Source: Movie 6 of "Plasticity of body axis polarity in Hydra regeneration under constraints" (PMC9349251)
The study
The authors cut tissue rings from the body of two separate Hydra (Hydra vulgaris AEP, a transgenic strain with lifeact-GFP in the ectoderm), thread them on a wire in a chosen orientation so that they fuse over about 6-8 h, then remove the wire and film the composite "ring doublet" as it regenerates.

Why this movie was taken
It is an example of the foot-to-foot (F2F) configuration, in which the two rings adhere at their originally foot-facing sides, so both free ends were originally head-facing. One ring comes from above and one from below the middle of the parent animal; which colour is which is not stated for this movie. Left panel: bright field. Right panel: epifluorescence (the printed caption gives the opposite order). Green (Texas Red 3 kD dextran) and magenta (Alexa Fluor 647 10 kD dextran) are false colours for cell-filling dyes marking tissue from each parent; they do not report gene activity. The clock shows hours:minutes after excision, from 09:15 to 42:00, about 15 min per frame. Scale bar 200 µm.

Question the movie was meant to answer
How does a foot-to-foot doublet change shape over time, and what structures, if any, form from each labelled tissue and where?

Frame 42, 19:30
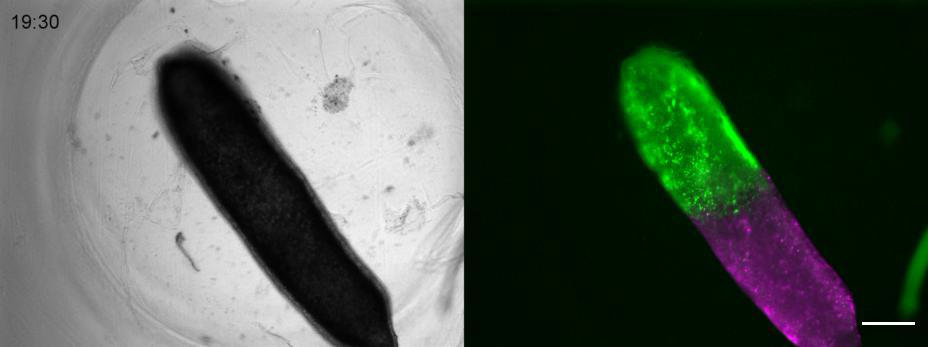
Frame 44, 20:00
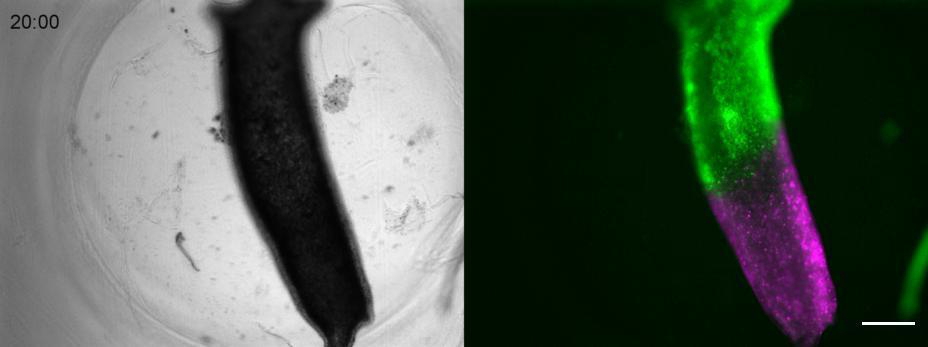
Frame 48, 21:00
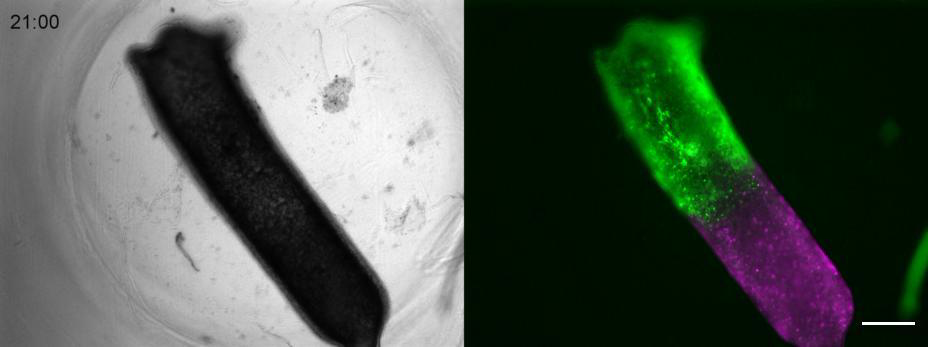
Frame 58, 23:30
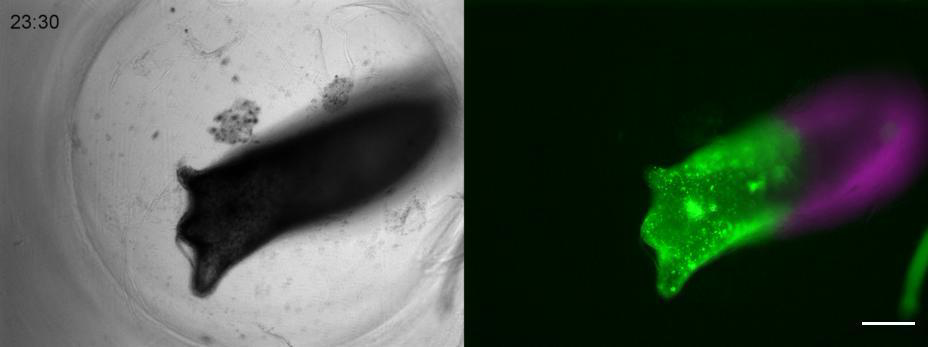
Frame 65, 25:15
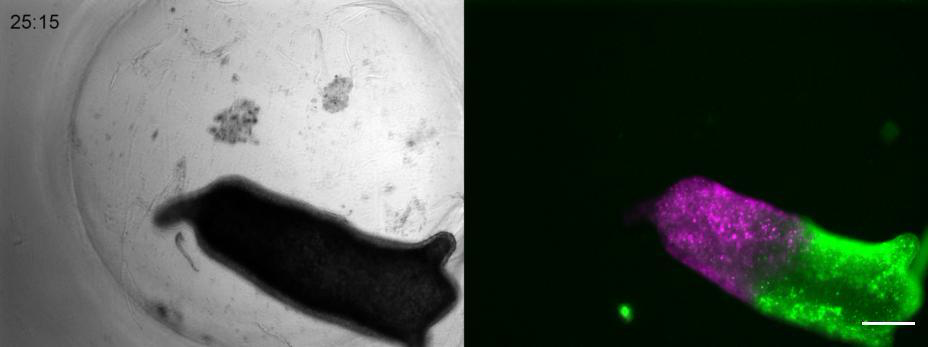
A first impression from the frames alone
The wall lets through most light at or near the graft junction, and this zone moves with the junction. While the doublet is swollen (about 19:30-23:15, and again at 26:45-27:00), the brightest granular patch in bright field lies close to the dye border. Both ends stay darker. The patch and the border shift together as the column swings (compare 23:15, 26:45 and 27:00), so it is unlikely to be only a bright spot in the illumination. The notes treat translucency as whole-body thinning. Possible causes are a mechanically soft seam that stretches most, tissue with fewer cells or less endodermal content, or an early change in fate. The peduncle of a normal Hydra is often paler, so the last option would be a hint of basal character where no foot protrudes. The simplest alternative is that the middle of any inflated tube looks thinnest.

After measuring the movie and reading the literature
A temporary pale patch at the graft seam
In one double-ended Hydra the wall at the graft seam let through about one and a half times as much light as the wall on either side in 19 of 24 frames between 17:30 and 23:15, then lost this peak, and because the seam lies at mid-body the movie cannot tell a special seam from the middle of an inflated tube.

A Hydra is a water-filled tube whose wall pales when stretched. The first reader saw the palest part of this double-ended animal at the seam between its two grafted rings, and thought it moved with the seam.

The missing test comes first: in this animal the seam lies within about 4% of body length of mid-column in most frames, so seam and middle cannot be told apart. There is no bright-field movie of an unfused ring, and wall thickness was not measured.

A patch is there. From 17:30 to 23:15 the seam transmits more light than both flanks in 19 of 24 frames, about 1.5-fold. It shows in raw grey values and at two positions in the well. These frames come from one animal.

The wider claim fails. Across 19:30-27:00 the green, head-forming side is brightest in 21 of 31 frames and the seam in 7. After 23:30 no elongated frame has a seam peak (0 of 19), including 26:45 and 27:00, two of the three time points offered as proof that the patch follows the seam.

I favour uneven distension and contraction of the inflated tube, at about 55%. In other animals pale regions follow local width (median correlation 0.77 in Video 3 and 0.71 in Video 1), and where the seam is off-centre (Video 3) the palest point lies near it in only 7 of 24 in-focus frames. Two frames here show one half pinched and dark while the middle clears.

Several measurements go against that reading. During the patch the column is no wider at the seam (ratio 0.99), and peak strength does not follow width. At equal body length the peak is present in 8 of 10 frames before 23:30 and 0 of 12 after. In Video 3 neither the seam (14 of 64) nor the middle (10 of 64) predicts the palest point well, and across all frames of Videos 1 and 3 the seam peak weakens as the seam bulges. Two rivals therefore stay open at about 20% each: a thin seam that later remodels, and dark contents or contracted tissue that shift around 23:30, when the magenta half becomes much darker. An early foot fate is unlikely: a head-facing seam in Video 1 is also pale in 29 of 40 frames.

The source paper prints the pale band in Fig. 3E without comment, and says seams heal reasonably smoothly though not always completely. The nearest paper I opened, PMC11925399, already describes uneven stretching in inflated Hydra. What remains is one transient band, cause unknown. Unequal rings, which put the seam off-centre, and direct imaging of thickness would decide it.

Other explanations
1. Thin, soft or cell-poor seam that later remodels (about 20%). For: narrow peak at the border, not explained by width, lost at matched length; summed dye dips there (0.83-0.92 of flank level). The paper says some interfaces are 'not fully organized into a continuous parallel array of fibers'. Against: dye dip persists (0.86-0.90) after the patch has gone; Video 3's off-centre seam is border-bright in only 5 of 24 frames; the paper says grafts heal reasonably smoothly and fibres can bridge the seam. The dye dip may be an unlabelled margin or an effect of normalising two dyes separately.
2. Dark luminal contents or contracted tissue on each side, leaving the middle clear (about 20%). For: dark granules and zones are seen; after 23:30 the magenta half falls to T 0.014-0.016 while the green half stays near 0.07-0.09, so opacity is redistributed without a matching change in length. Against: contents cannot be identified in these images.
3. Early basal fate at the former foot-facing seam (about 3%). For: location only. Against: patch lost by 24:00, no foot by 42:00, and the H2H animal, whose seam is head-facing, is border-bright in 29 of 40 frames. No foot stain exists.
4. Illumination artefact (about 2%). Against: two column positions and raw grey.

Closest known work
PMC11925399 (opened in passages; same laboratory, Development 2025) is nearest: roughly homogeneous osmotic stretching, and inhomogeneous stretching focused at actin foci during contractions. Same: uneven, transient stretch of inflated Hydra tissue. Differs: spheroids from tissue pieces, no graft seam, cell areas rather than transmitted light; it places ruptures at foci and never in ordered fibre regions.
PMC9349251 (source, opened): prints the still and describes seam healing, no transmission claim.
PMC8664257 (opened only by word search, one Methods passage; abstract): osmotic inflation cycles; no seam.
PMC8872179 (abstract only): frustrated polarity; no thickness claim there.
Left as new: only a transient pale band at one aboral graft border, of unknown cause. Searches 21, 22, 30, 33 found nothing closer.

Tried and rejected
First background model carried debris shadows; replaced by a smooth masked fit. Correlating peak offset with border offset was uninformative (r -0.27, -0.26). My first Video 3 evidence used chosen frames; the full count is 14 of 64 near the border, 10 of 64 near mid-length, so neither predicts the peak well there. In that movie's palest third, 9 of 21 are near the border and 5 of 21 near the middle, which does not favour mid-length as such. Over all 64 frames, border peak ratio fell with width ratio (-0.45, p<0.001), and over all 69 in Video 1 (-0.39, p 0.001), against a simple width account. Video 2: dye fields overlap obliquely, not counted. Video 3 frames 52, 62 and 64 are end-on or defocused and some enter the all-frame counts.

